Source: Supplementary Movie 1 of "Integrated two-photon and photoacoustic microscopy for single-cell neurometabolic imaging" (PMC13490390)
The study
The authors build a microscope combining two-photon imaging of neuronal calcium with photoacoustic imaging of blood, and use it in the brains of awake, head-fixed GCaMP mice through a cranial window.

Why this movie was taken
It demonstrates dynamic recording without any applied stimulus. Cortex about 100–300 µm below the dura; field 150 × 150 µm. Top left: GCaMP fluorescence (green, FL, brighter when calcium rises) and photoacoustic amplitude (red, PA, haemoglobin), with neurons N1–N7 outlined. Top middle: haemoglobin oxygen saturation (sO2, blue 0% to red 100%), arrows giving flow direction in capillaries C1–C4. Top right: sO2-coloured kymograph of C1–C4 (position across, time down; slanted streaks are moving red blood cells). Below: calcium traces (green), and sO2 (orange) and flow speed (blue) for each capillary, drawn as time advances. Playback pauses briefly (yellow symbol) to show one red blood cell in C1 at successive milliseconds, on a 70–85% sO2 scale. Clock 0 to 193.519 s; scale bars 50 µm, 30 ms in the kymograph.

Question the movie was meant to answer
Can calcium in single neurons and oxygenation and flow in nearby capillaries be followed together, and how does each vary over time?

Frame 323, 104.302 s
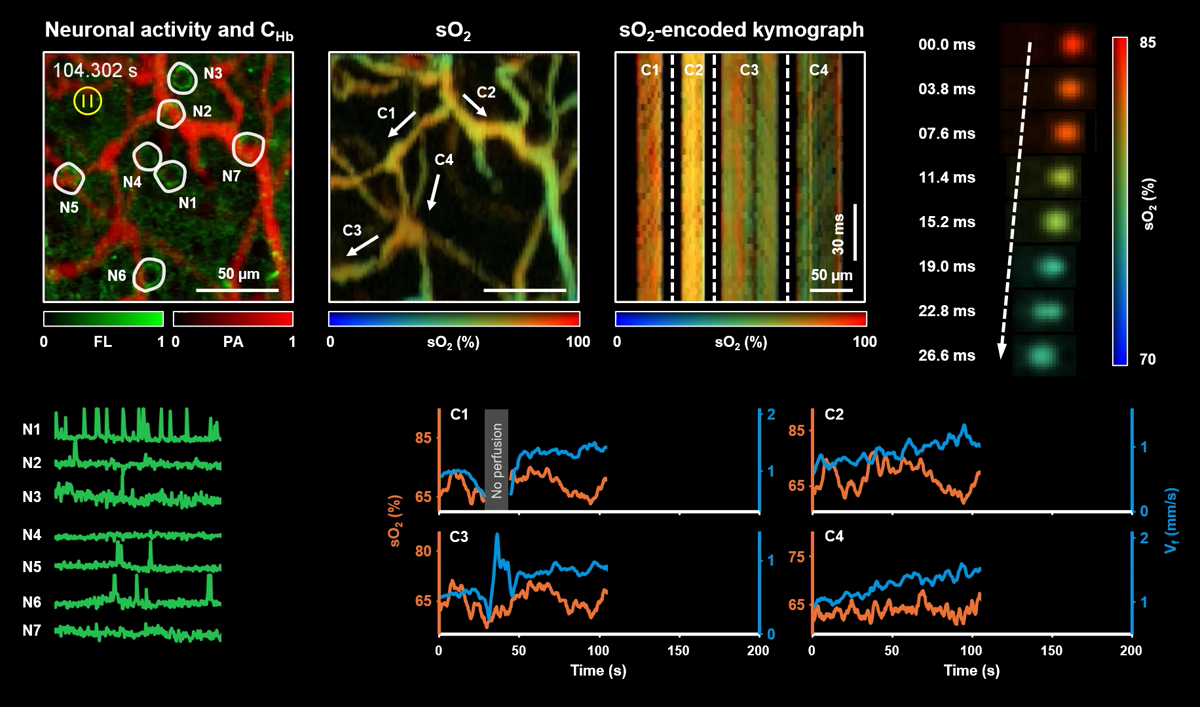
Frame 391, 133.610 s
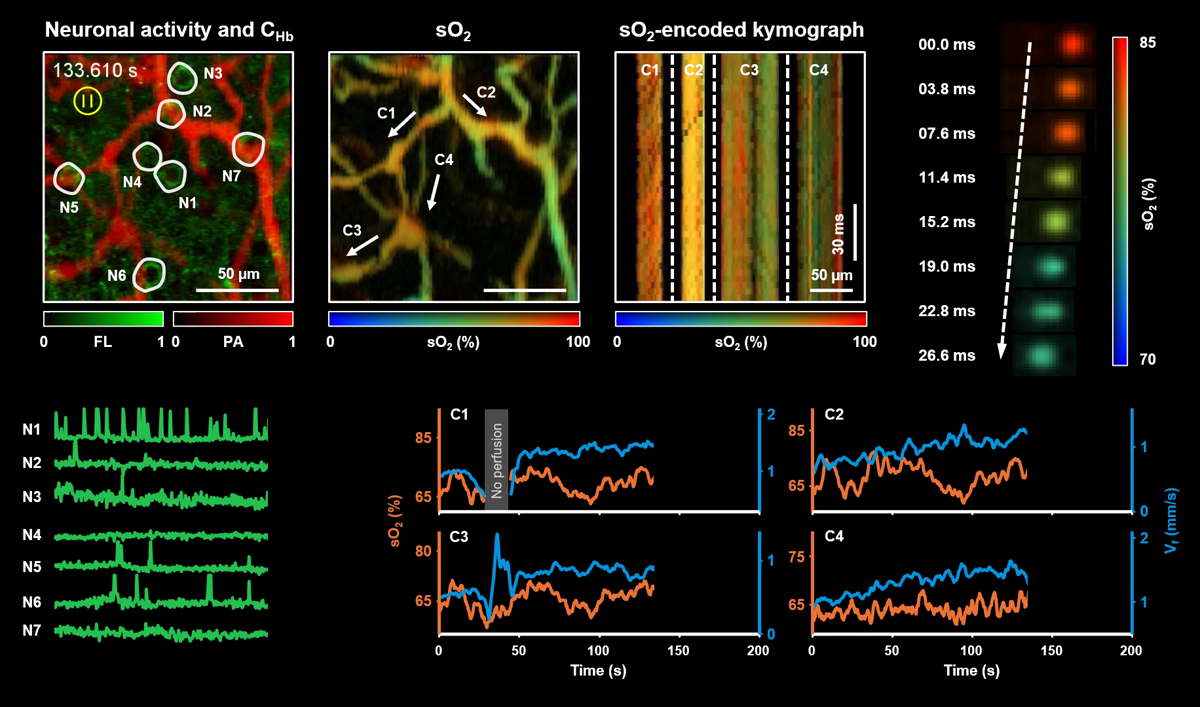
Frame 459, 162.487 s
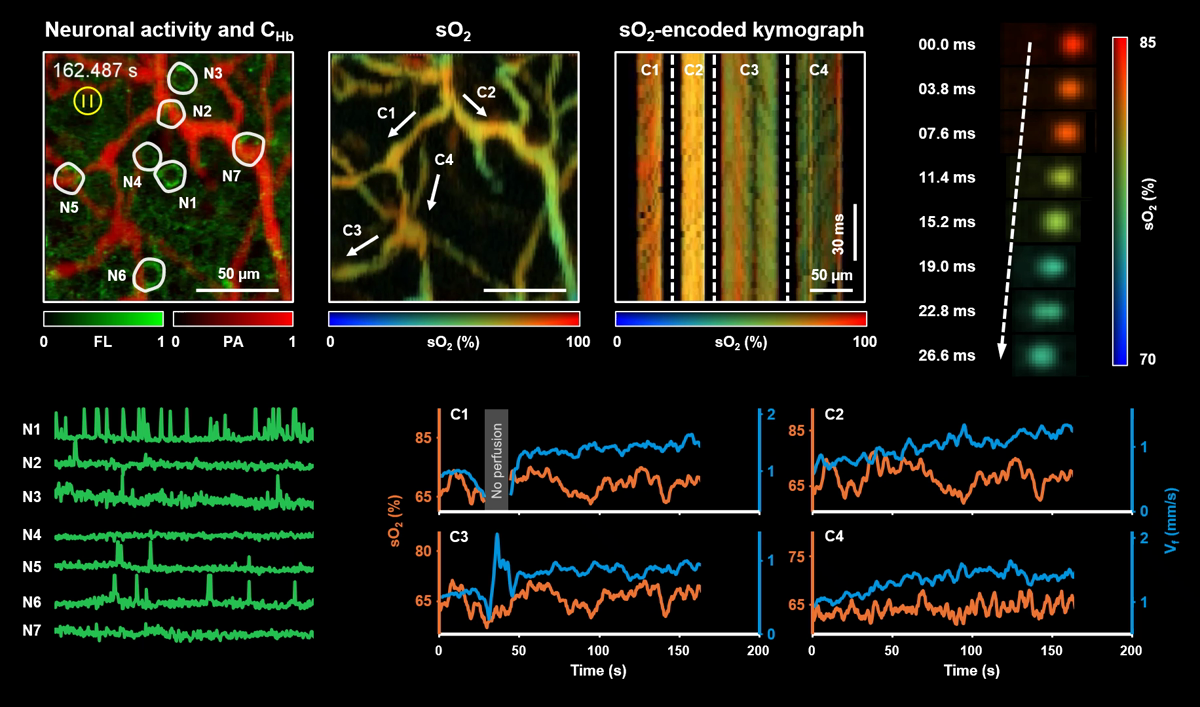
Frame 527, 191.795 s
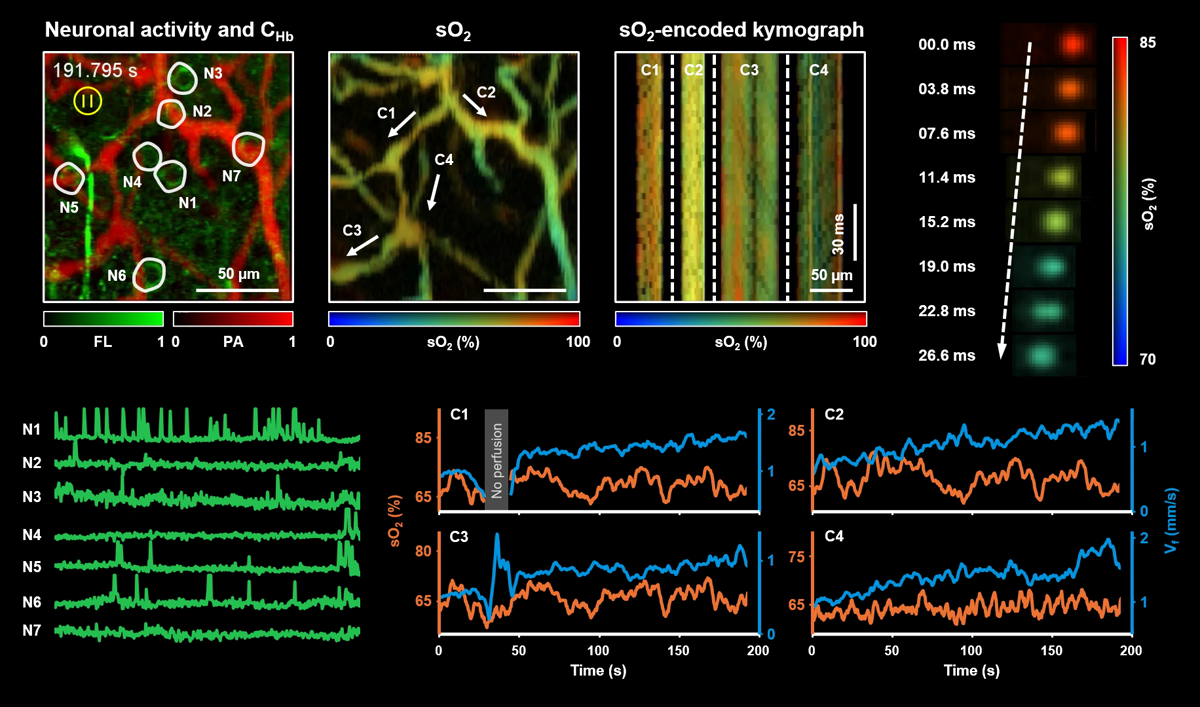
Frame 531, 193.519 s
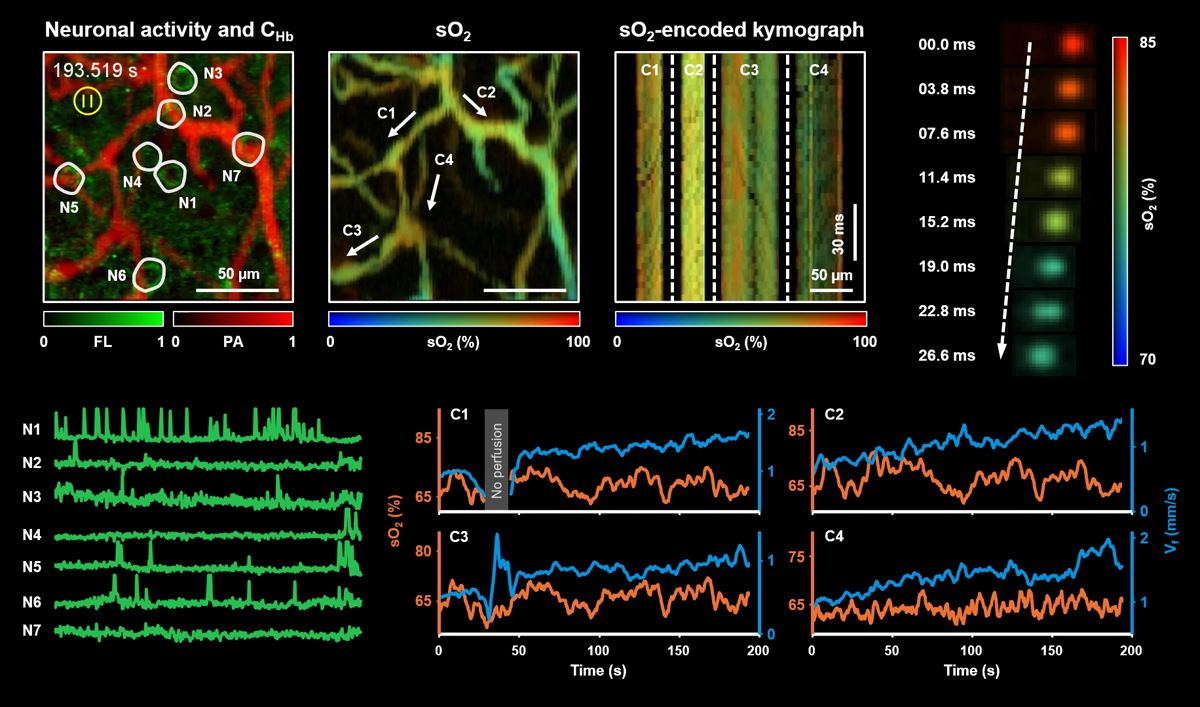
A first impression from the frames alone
C4's flow surge starts before visible neuronal activity, and C3 peaks 3-4 s later. Seen: C4 climbs from about 163-168 s, the edge neuron fires near 169 s, N5 and N4 after 179 s, and C4 peaks near 184-185 s followed by C3. C1 and C2 do not surge likewise. Inference: an arousal or neuromodulatory change could drive vessel then neurons, or unseen cells could have acted first. The C4-to-C3 delay far exceeds red-cell transit over this distance, so simple carriage of fast blood does not explain it; resistance changes could.

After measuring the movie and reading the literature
Capillary speed-up before neurons fire: no coupling shown
In one event in one awake mouse, a thin capillary's plotted blood speed steps up about 15 s before two outlined cells light up, but other cells had already fired, an independent check could not confirm the speed-up, and nothing ties it to a second capillary's later rise.

The independent test of the speed-up did not support it. Five diagonal-gap fits during C4's surge have a median of 1.70 mm/s, against about 1.68 in 14 earlier fits, and none falls between 165 and 180 s. A streak estimator failed in C4 while following the plot in C3. Pupil, locomotion, arteriole diameter and repeat surges cannot be tested.

What is seen is one event in one mouse. C4's drawn speed goes from 1.41 mm/s at 150–161 s to 1.77 at 166–178 s, starting near 162 s, and peaks at 1.95 at 183.2 s; C3 peaks at 187.5 s. One of four capillaries takes the first step.

The order against neurons holds for 2 of 2 named cells: N5 fires at 179.7 s and N4 at 184.0 s. It fails for the field: 3 of 3 other sites with events in 140–162 s had already fired, including the lower-edge neuron at 154.8 s and N1 at 151.0 s. Neuronal activity therefore does not begin after the flow change, and cells outside the optical plane are unseen, as the authors concede.

The late peak lies in a disturbed stretch. From 179 s, horizontal bands cross C4, up to 68% of its right part is dark, and row jumps rise in C4 and C3. Movement is plausible but inferred: rigid shift stays within 0.1 px, row jitter was as high early in the record, and C2 is undisturbed. Sensor noise is not excluded.

The C4-to-C3 lag is unsupported as propagation. Away from the event their detrended speeds correlate at 0.09 at 3.5 s, and C4's scan path runs past the hub. When C1 stopped, C3's left half darkened with it and C4 did not. Yet C3 sped up during that stop, so it has another feeder, and C4 cannot be excluded. C2 falls before rising at 184–189 s, and C1's rise is within its usual range, so a common surge is not shown either.

The paper plots these traces in Fig. 1g,i, known to me from caption and movie only, and reports no such sequence in the passages read. No other movie has a comparable trace. The nearest opened paper shows oxygen fluctuations persisting without local neural activity and attributes them possibly to irregular capillary flow. Only an unreplicated two-capillary sequence is left as new. I judge it most likely unrelated spontaneous variation and a later episode, with fitting artefact the main rival.

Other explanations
Velocity-fit artefact for the whole surge (about 22%; higher for the 180–187 s peak). For: gap fits show no increase (median 1.70, n=5, against about 1.68, n=14); a static bright column crosses C4; horizontal bands from 179 s; 10 µm per line at 230 Hz would be 2.3 mm/s, close to the peak (calculated). Against: dark fraction near 0 at 165–178 s; few and scattered gap fits cannot exclude a 25% rise.
Arousal or neuromodulation acting on vessel first (about 10%). For: onset leads N4 and N5 (2 of 2) and a cluster follows. Against: C1–C3 (3 of 3) do not step at 162–167 s; no image disturbance before 179 s; 3 of 3 other sites had already fired. No pupil or movement record.
Seen or unseen neurons first (about 10%). For: edge neuron 154.8 s, N1 151.0 s; a single plane is imaged and authors concede missed cells. Against: earlier firing of the edge neuron at 143.8 s and N1 at 141.7 s was not followed by a comparable C4 rise. Cannot be tested here.
C4-to-C3 carriage or resistance change: not established, not excluded (1 event, no demonstrated connection).

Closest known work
Nearest: PMC8282088 (opened, selected passages). In awake mice, cortical oxygen fluctuations persist when neural activity is silenced; irregular single-capillary red-cell flow could drive them. Same: vascular variation not explained by local firing. Differs: red-cell spacing and tissue oxygen, no capillary pair beside single-neuron calcium. Left as new: only one unreplicated sequence in two capillaries, with no established mechanism.
PMC6893036 (opened, selected passages): locomotion raises cortical oxygenation even with neural activity and functional hyperaemia blocked. Same: behaviour can drive oxygenation. Differs: locomotion recorded; no capillary pair.
PMC4922613 (not opened; abstract opening): global vascular fluctuations separate from local neural ones.
PMC7318612 (not opened; abstract opening): motion artefacts, including axial, in awake multiphoton imaging.

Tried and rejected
C4 streak estimator: no usable values; lagged row correlation in C4 was dominated by zero lag. Both worked in C3, so failure in C4 does not show unchanged flow. Gap slopes: in my first draft I cited 1.38 to 1.70 mm/s as support; all 27 fits together do not support it, so that claim is withdrawn. I also withdraw that C1, C2 and C3 rise together: C1's rise is within its usual variation and C2 first falls. Rigid shift found no movement beyond 0.1 px; row jitter rose at 179 s but was equally high early in the record. Earlier frames match the final trace, so no redrawing. A first digitisation cropped C4's and C2's tops; corrected in a check. Tests that could not be run: pupil, movement, arteriole diameter, astrocytes, repeat surges, vessel connection in depth.

